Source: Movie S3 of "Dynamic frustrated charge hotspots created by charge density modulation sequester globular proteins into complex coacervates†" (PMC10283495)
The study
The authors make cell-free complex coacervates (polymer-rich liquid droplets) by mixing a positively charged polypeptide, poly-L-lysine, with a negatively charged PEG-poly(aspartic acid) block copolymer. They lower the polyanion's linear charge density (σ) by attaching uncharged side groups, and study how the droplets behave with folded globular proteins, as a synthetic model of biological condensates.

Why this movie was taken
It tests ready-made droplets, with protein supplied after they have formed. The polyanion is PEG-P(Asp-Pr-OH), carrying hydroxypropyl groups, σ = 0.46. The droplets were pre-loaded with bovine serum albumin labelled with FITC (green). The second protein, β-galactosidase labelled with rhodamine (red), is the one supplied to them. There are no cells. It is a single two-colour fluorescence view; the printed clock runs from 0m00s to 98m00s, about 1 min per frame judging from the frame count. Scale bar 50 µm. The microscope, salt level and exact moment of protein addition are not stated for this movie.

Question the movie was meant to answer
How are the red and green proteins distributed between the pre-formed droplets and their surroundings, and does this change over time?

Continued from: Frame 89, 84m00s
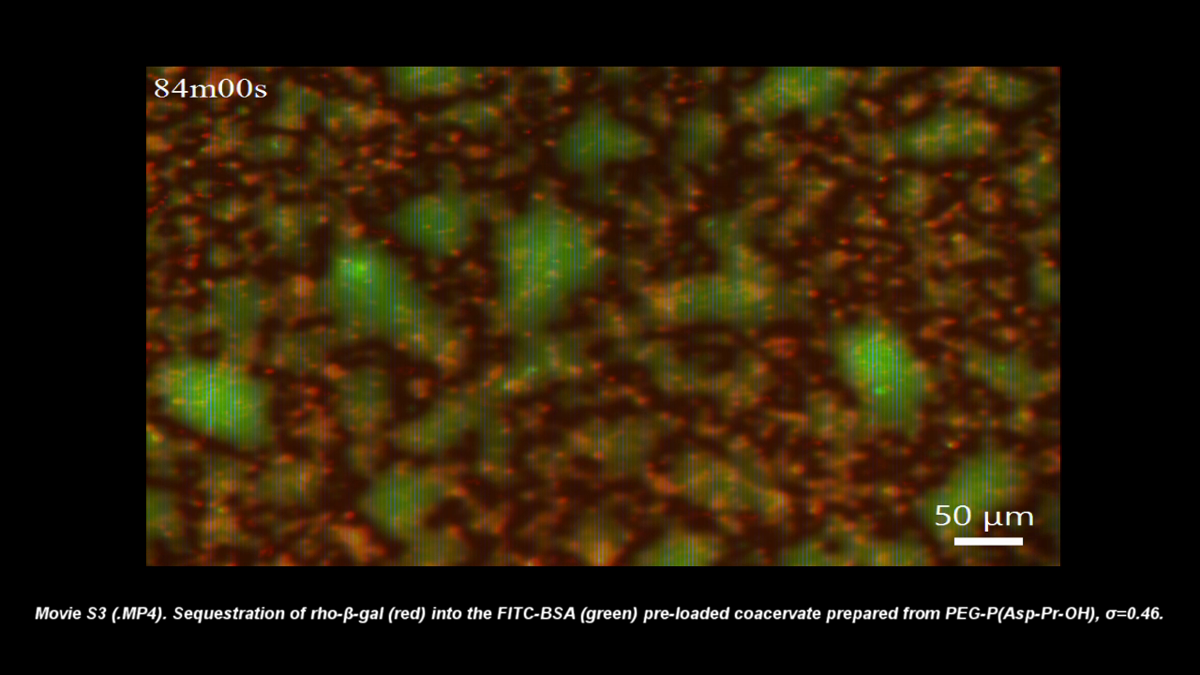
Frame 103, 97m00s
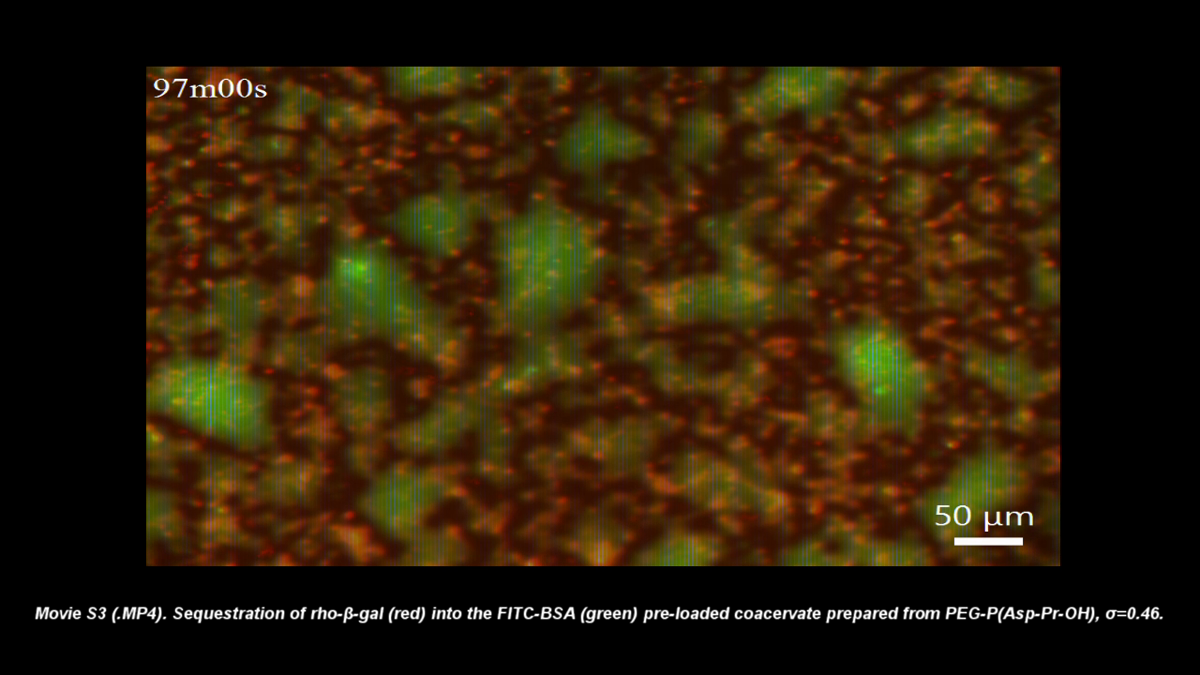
The coacervate stays in its arrested state: over these 13 minutes no clear merger occurs, the droplets keep their outlines beyond slight edge changes, and the β-galactosidase bodies over and between them neither dissolve nor gather further. The BSA clumps also stay put, and BSA signal holds nearly steady in the large droplets, apart from brief dips across the whole field. The slight, even rise in β-galactosidase signal continues both over and between droplets without changing their contrast, so it does not show further uptake.

With nearly 40 minutes now almost unchanged, net transfer of either protein has become very small. The irregular, pinned outlines still suggest that the shapes, at least, are trapped.

β-galactosidase therefore ends up associated with the coacervate, as discrete spots and mixed-protein material with a weaker haze between the spots, while BSA remains concentrated in the droplets. BSA signal summed over the field is about the same as at the start, although it is spread over more of the surface, and the surroundings do not brighten. The movie thus fits enzyme joining resident BSA without replacing it; a loss of a few percent would not show.

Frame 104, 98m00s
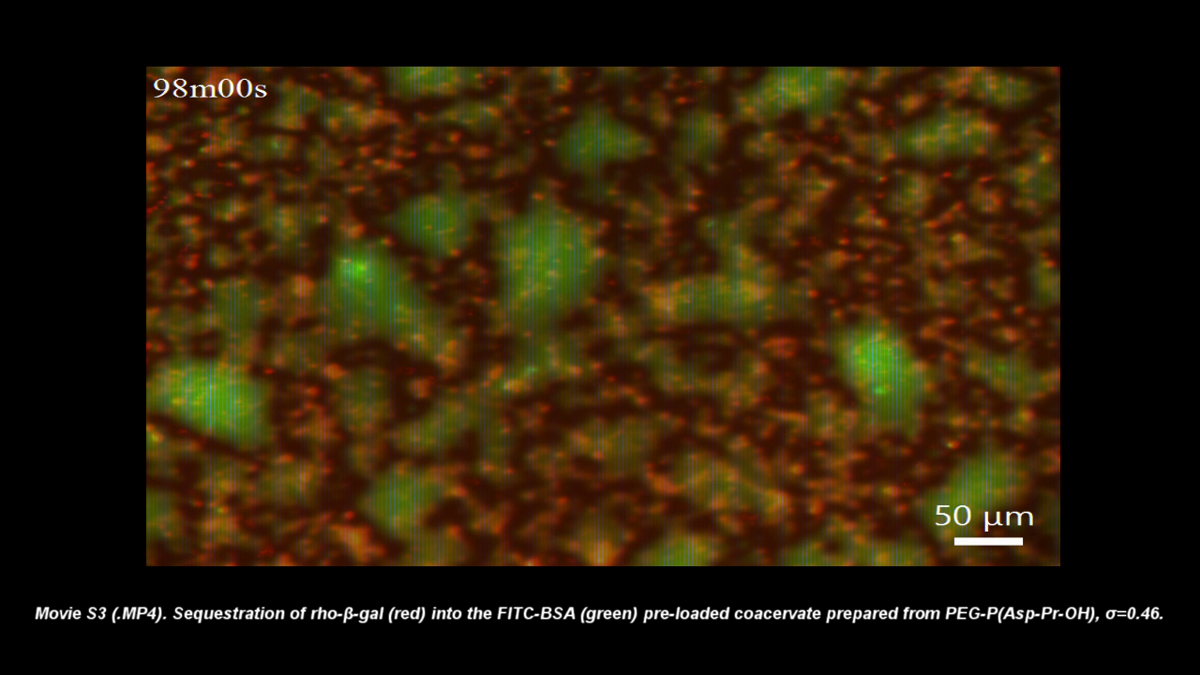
The coacervate did not visibly change in this last minute. The droplets keep their outlines and neighbours, the β-galactosidase bodies and bright BSA clumps stay in place, and neither protein's signal shifts beyond flicker. One minute adds little by itself, but it extends the quiet period without any late fusion or release.

The movie therefore ends with both proteins associated with the coacervate but differently shared. BSA is strongest in the large, thick droplets. β-galactosidase signal is on average about equal per area over large droplets and thin mixed material, so the thin material looks enzyme-weighted mainly because it holds less BSA. This pattern fits the authors' caption, which calls it sequestration of the enzyme into BSA-loaded coacervate. Free lysine charges probably bind the acidic enzyme without requiring BSA to leave. An enzyme signal that does not grow with droplet thickness suggests deposition from above or capture at a surface rather than filling of the droplet volume, but this view cannot separate enzyme inside from complexes attached to the surface. Optical sections and calibrated measurements of each protein would be needed to settle that, and to detect a small BSA loss.

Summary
Poly-L-lysine and PEG-P(Asp-Pr-OH) attract each other and separate from water as a dense liquid. The polyanion's reduced charge probably leaves lysine sites free to bind acidic proteins. At 0 min, BSA is concentrated in the droplets, while β-galactosidase gives only a haze outside them. Enzyme-rich bodies appear from about 2-3 min, multiply after 5 and reach most of the population by 16. They are probably enzyme-polylysine complexes, and several visibly settle from above. Enzyme stops accumulating over the droplets between about 40 and 47 min.

Meanwhile the coacervate flows, fuses and spreads. The bent droplet bridges to an enzyme-bearing neighbour by 19-20 min and fills its recess by 43, while small droplets link into a branched, mixed-protein network. Distinct droplets fall from roughly 460 at 8 min to 90 at 47. Large droplets dim, but BSA signal summed over the field stays within about 10% of its mean, so the main cause is spreading, not loss or bleaching. Coarsening slows by about 59 min, and after about 60 the pattern barely changes. Wetting and pinning probably hold the irregular shapes. Large droplets remain BSA-dominated, with enzyme spots and a weaker enzyme haze over them.

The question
The movie answers this largely. β-galactosidase changes from a haze outside the droplets (0 min) to bodies associated with them (24 min), then to mixed-protein patches (47 min) that persist at 84 and 98 min. BSA stays concentrated in the coacervate throughout, its summed signal is conserved, and the surroundings do not brighten. The result therefore fits the enzyme joining BSA rather than replacing it.

The movie does not show whether spots over large droplets lie inside, on the surface or beneath. The conservation of BSA assumes that displayed brightness scales with protein, and a loss of a few percent would not be seen.

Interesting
First, β-galactosidase collects as discrete bodies that remain visible over large droplets for more than an hour. A faint haze between them rises until about 47 min, but could be unresolved or out-of-focus spots. The authors' companion movie of the enzyme in BSA-free coacervate also shows flecks within droplet outlines, whereas their BSA movie shows droplets filling more evenly. Flecks are therefore a property of the enzyme, not of competition with BSA. I am confident of the pattern, but not whether the bodies are solid-like or a second liquid phase. Photobleaching recovery within spots, and enzyme with polylysine alone, would help.

Second, thin material looks mixed while large droplets look BSA-dominated, yet enzyme signal per area is nearly the same over both. BSA follows droplet thickness and the enzyme does not. Deposition from above, or capture at a surface, would explain this, and the separated channels do not support BSA simply masking enzyme. I am fairly sure of the measurement, less of the cause. Three-dimensional imaging of both proteins would test it.

Third, coarsening stalls as enzyme bodies accumulate. The enzyme might bridge polylysine chains and stiffen the coacervate, or coat interfaces, but pinning to glass could suffice: many droplets were already angular at 0 min, and in the companion enzyme movie droplets stay round for 22 min while enzyme enters. The slowdown is clear, but a role for enzyme is a guess. Enzyme-free controls on pinning and non-wetting surfaces, plus microrheology, would separate these.

